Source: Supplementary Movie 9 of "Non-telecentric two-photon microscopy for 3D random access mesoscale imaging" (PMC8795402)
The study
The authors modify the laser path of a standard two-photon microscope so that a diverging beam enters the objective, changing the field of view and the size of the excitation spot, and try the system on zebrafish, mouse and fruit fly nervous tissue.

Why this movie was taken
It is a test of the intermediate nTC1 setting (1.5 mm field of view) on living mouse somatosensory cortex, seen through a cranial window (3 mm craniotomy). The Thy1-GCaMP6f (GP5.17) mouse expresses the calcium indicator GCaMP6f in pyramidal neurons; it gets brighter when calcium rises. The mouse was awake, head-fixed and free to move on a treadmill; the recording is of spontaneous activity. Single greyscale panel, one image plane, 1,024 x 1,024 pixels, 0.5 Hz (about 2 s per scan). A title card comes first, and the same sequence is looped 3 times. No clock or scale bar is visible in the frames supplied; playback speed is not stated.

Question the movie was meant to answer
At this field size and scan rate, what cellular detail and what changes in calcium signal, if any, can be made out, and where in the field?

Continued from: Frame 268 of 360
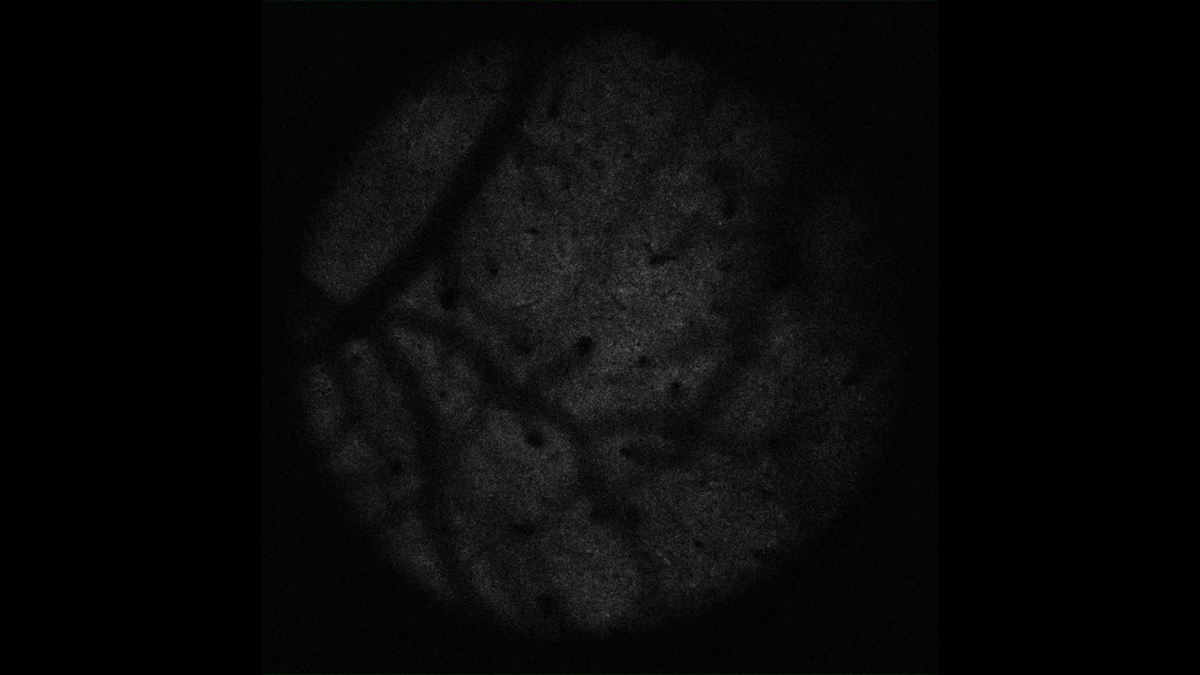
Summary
Pyramidal neurons in awake mouse somatosensory cortex gather input on dendrites. When dendritic spikes or backpropagating action potentials open voltage-gated calcium channels, GCaMP6f brightens, then dims as calcium is buffered and pumped out. The title card fills frames 1–90. Frames 91–180 hold 30 scans of about 2 s, each shown for three frames, so the cortex is seen for about 60 s; everything from frame 181 on is an exact replay. Short, branching processes, probably apical tufts cut by a superficial plane, light within about 400 µm at frame 91, then a different set lights across about 0.9 mm at 94. A fan beside a small vessel and a second cluster flare at 118. The densest activity follows: a broad event at 127, silence at 130, the fan again at 133 and the strongest burst at 136. A 300 µm patch lights at 151, and a broad burst runs from 169 to 175. Most lit sites last one scan. Neuropil rises with the bursts, while tissue shifts stay within about 2 µm, favouring calcium changes over movement.

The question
This movie partly answers the question. At 1.5 mm and 0.5 Hz, short dendritic processes, surface vessels and smaller vessel cross-sections can be made out against unresolved neuropil. A few steady, soma-sized profiles, at least one a ring about 15–20 µm across, lie beyond the surface vessels near the edge of the lit disc, where the plane may reach upper layer 2; none shows a clear calcium event. Calcium changes are clear in the dendrites: the fan is bright at frame 133 (replayed at 223) but absent at 130 and 157. Most strong events lie in the central cortex, where the neuropil also rises by 8–13%. The lit disc is 1.3 mm wide, smaller than the 3 mm craniotomy, and dims toward its edge, so fewer events there need not mean less activity. The scans cannot resolve single spikes, firing order or the number of neurons.

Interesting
First, the spot at the base of the fan lights at frames 91, 118 and 133, about 18 and 10 s apart, with different neighbours each time; a second cluster lit at 118 and 121 returns at 151. These recurrences lie within one showing, so they are real. The fan may be one tuft joining different active sets, with moderate confidence. Imaging at 10–30 Hz and tracing its branches to the soma would test this.

Second, in the broad bursts (94, 136, 169–172) the lit processes are almost wholly replaced from one scan to the next, between periods of near silence. Shared input or arousal could recruit successive groups of tufts, but this is a guess. Recording treadmill speed, pupil size and whisking, then silencing long-range inputs to layer 1, would test it.

Third, neuropil brightness follows the amount of dendritic activity closely across scans, with little change in the distant half and none beyond the tissue. In a few scans (109, 112, 124) the rise fills only a band of the slow scan, which could be a widespread calcium transient lasting under a second; GP5.17 somata have a half-decay near 140 ms (PMC4177405). I am moderately confident in the first, less in the second, because small depth shifts could contribute. Fast scans with a calcium-insensitive reference dye would separate them.

